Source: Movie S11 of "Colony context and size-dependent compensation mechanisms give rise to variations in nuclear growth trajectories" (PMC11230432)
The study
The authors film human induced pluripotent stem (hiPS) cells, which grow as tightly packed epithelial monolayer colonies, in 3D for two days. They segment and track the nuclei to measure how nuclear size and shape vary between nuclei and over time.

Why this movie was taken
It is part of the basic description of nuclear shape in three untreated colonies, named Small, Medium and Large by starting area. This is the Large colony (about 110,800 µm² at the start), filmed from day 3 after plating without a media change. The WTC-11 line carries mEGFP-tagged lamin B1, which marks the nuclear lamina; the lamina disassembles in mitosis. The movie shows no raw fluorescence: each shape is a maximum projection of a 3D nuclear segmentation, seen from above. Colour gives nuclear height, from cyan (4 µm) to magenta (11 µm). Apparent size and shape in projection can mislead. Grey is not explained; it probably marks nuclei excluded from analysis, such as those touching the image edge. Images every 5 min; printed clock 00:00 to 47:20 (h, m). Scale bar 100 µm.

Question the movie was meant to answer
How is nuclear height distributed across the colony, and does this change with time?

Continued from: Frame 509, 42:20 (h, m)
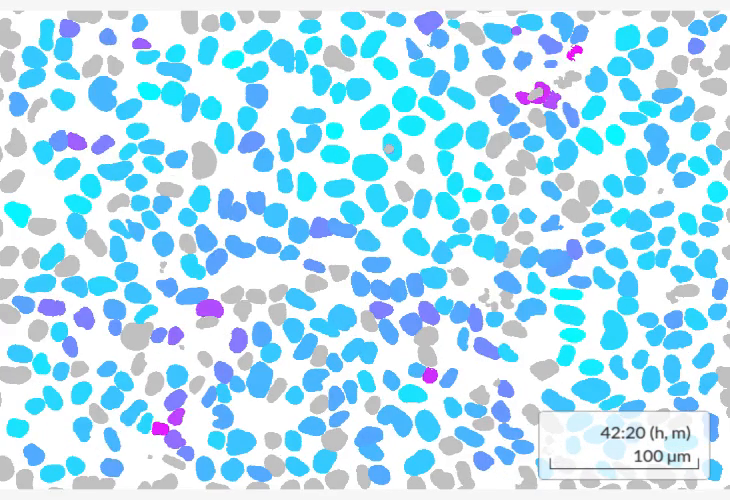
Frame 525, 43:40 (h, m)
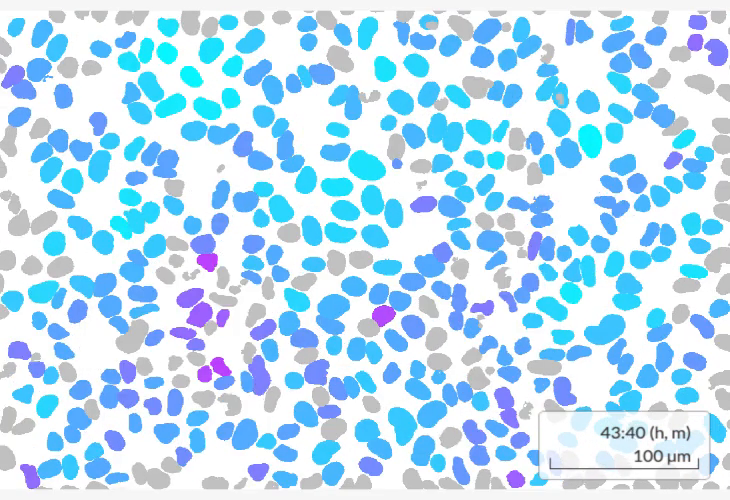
The colony builds a new tall column on its left while its flattest areas shrink, so the average height rises from about 5.7 to 5.9 µm, with the centre-right gaining too. Beside the central unmeasured group, a flat neighbour of one tall nucleus rises from about 42:45. The two press together and are very tall by 43:15-43:25, as another nucleus farther inward narrows and heightens. The large unmeasured nucleus beside them barely moves, which favours local squeezing over drift. The bare strip nearby refills with small nuclei, probably daughters of the cells that divided in it, so division may supply the crowding; the lower-left column meanwhile flattens.

Two large unmeasured nuclei, in the upper-left interior and right of centre, disappear between about 42:45 and 43:15, leaving bare spaces that persist at 43:40, one with a small fragment. In the paired lamin B1 recording each becomes a large hazy ring of dispersed lamin, so both enter mitosis and the spaces are not empty. Whether such large cells divide normally cannot be told yet.

The four aligned nuclei on the right separate but stay fairly flat. The ragged upper-right outline loses its extreme height by 42:35, while bright debris remains there.

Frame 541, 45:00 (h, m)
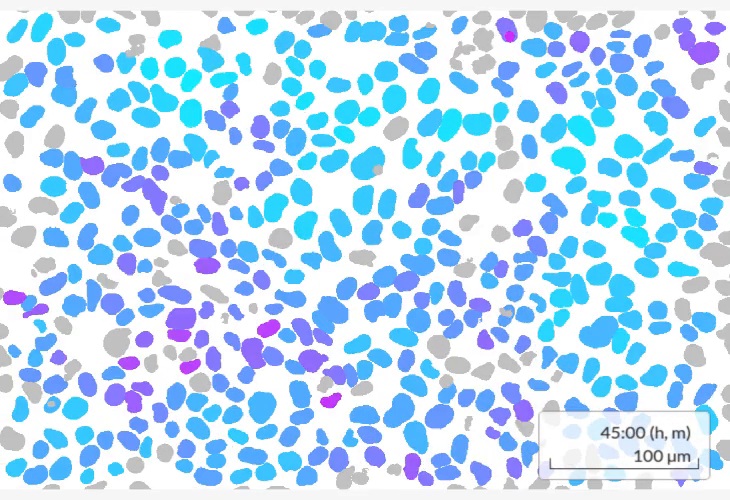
The colony is gaining height quickly as its left-side crowding spreads over a wider area: the average rises from about 5.9 to 6.3 µm in 80 minutes, more nuclei fill the field, and the sheet compresses by roughly 4% in area. The rise is concentrated in the left and centre, while the right interior holds near 5.7 µm and the upper-left interior also stays low. The two pressed nuclei beside the central unmeasured group lose height by 43:55-44:05 yet stay in contact, then rise again by 45:00. Contact alone therefore does not set height; the load from surrounding cells probably fluctuates. Other tall clusters form below and inward of them, including a pair that presses together and rises from about 44:35.

In the upper left, the space left where an unmeasured nucleus entered mitosis widens until about 44:35, bordered by taller nuclei, then partly refills as a chain of narrow, closely packed nuclei forms nearby. Nuclei also close the right-hand gap, where another large cell was in mitosis, and remain fairly flat, so refilling need not raise height.

The isolated tall nucleus below the centre peaks near 44:20, then drops without a clear break-up, which argues against mitosis. A tiny, extremely tall outline at the upper right hardly moves after 44:20, so it is probably debris or a dying remnant.

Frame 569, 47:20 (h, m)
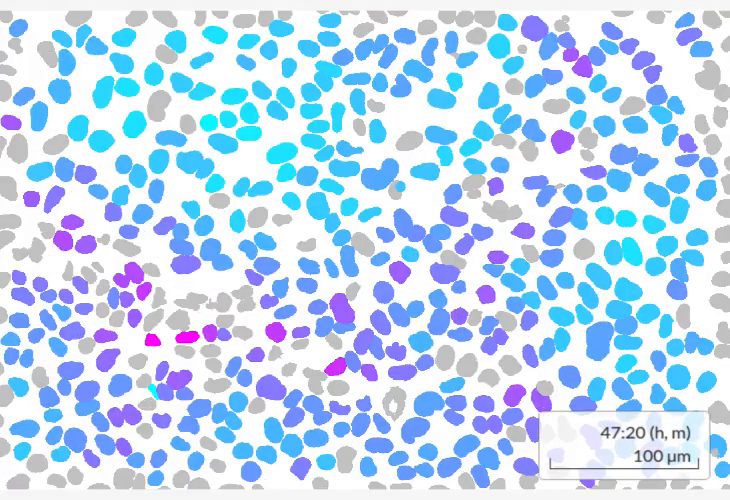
The colony ends the movie with its strongest late episode of crowding, centred on the left, while its upper-left and right interiors stay lower. The two pressed nuclei become very tall by 45:45, ease slightly around 46:10, and are very tall again by 46:55. Neighbours join them in an upward column, and small nuclei fill the bare area at the far left, so packing and height rise together there. Local compression and recent divisions probably both contribute.

At 47:20 the block is still as densely packed and its measured nuclei are still about 8 µm tall, but many have lost their height value, perhaps because tracks near the movie's end are too short to analyse. One of the two pressed nuclei now has a crumpled lamina in the paired lamin B1 recording, while the other stays very tall. The large unmeasured nucleus beside the block indents, then is replaced near 46:30 by a hazy ring of dispersed lamin, so it enters mitosis; a tall nucleus on the block's other side breaks up and does the same.

Right of centre, more nuclei reach intermediate height. Over two days, then, height was not fixed by distance from the margin: early spreading lowered it, and later packing raised it in shifting patches, with mitosis adding brief variation.

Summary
In an epithelial sheet, nuclear height probably reflects how much lateral room each cell has: spread cells flatten their nuclei, while crowded, columnar cells hold them taller. At 00:00 this hiPS colony had tall, closely packed nuclei a few cells inside its flanks, with flatter nuclei at the free rim and in the middle. The colony then spread faster than division filled it. Its margins advanced out of the field by about 21:40, and average nuclear height fell from about 7.0 to 5.2 µm by 24:40, leaving mainly a lower-left tall domain, and to a low, fairly even 4.9-5.0 µm between about 27:00 and 34:00.

Spreading faded to about 1% in area per hour after 29:00 and had stopped by about 36:00. Small nuclei then accumulated in a sheet of nearly constant or slightly shrinking area, and height recovered to about 6.5 µm, most strongly on the left. Short-lived spaces opened and closed throughout, often beside bunched, taller nuclei. The paired lamin B1 recording shows that most of those checked held mitotic cells with dispersed lamina, so rounding cells probably squeeze their neighbours; in confined epithelial cells, rounding can deform the surroundings [PMC4696517]. Bright lamin debris shows that some cells also died. Membranes and forces were not observed.

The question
The movie answers the question partly. Height is clearly regional and changes with time. At 00:00 tall nuclei form bands inside the flanks, around a flatter middle and within a flat rim. At 24:40 most nuclei are flat, with taller ones at the lower left; 32:30 is lower and more even. At 40:30 tall patches return, and by 47:20 the left, lower and central-right areas are taller while the upper-left and right interiors stay flatter. So neither the pattern nor the overall level is fixed. Taller nuclei were more closely packed in most frames sampled, but the correlation is weak to moderate. Because the margins leave view, later frames cannot compare edge with centre. Unmeasured nuclei leave gaps, and the cause of the changes remains untested.

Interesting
1. Two pressed nuclei on the left rose by 43:15, eased by 44:05, and rose again by 45:45 and 46:55, whereas four aligned nuclei on the right stayed flat from 41:25. Fluctuating compression, not contact alone, could set height, and rounding mitotic neighbours are one plausible source. Confidence is moderate. Image membranes and myosin, and measure height while single neighbours divide, with mild myosin inhibition or local laser cuts.

2. Several unusually large unmeasured nuclei persisted for hours, then lost their outline (20:00, 39:55, two near 43:10, 46:30). In each case the paired recording shows lamin B1 dispersing into a large ring, so these cells still enter mitosis. I am fairly confident of that, but not of their being polyploid or of what their divisions produce. Add a DNA reporter and follow the daughters.

3. Height fell for over a day, then recovered once spreading stopped. In the paper's Small and Medium colonies it fell (about 8.6 to 5.4 µm and 7.6 to 5.1 µm) without such a recovery by about 44:00, so the large colony may be the one that switches from expansion to filling in. I am fairly confident of the reversal, less so of its cause. Correlate local density with height, block division, or confine colonies on micropatterns, using a wider field.

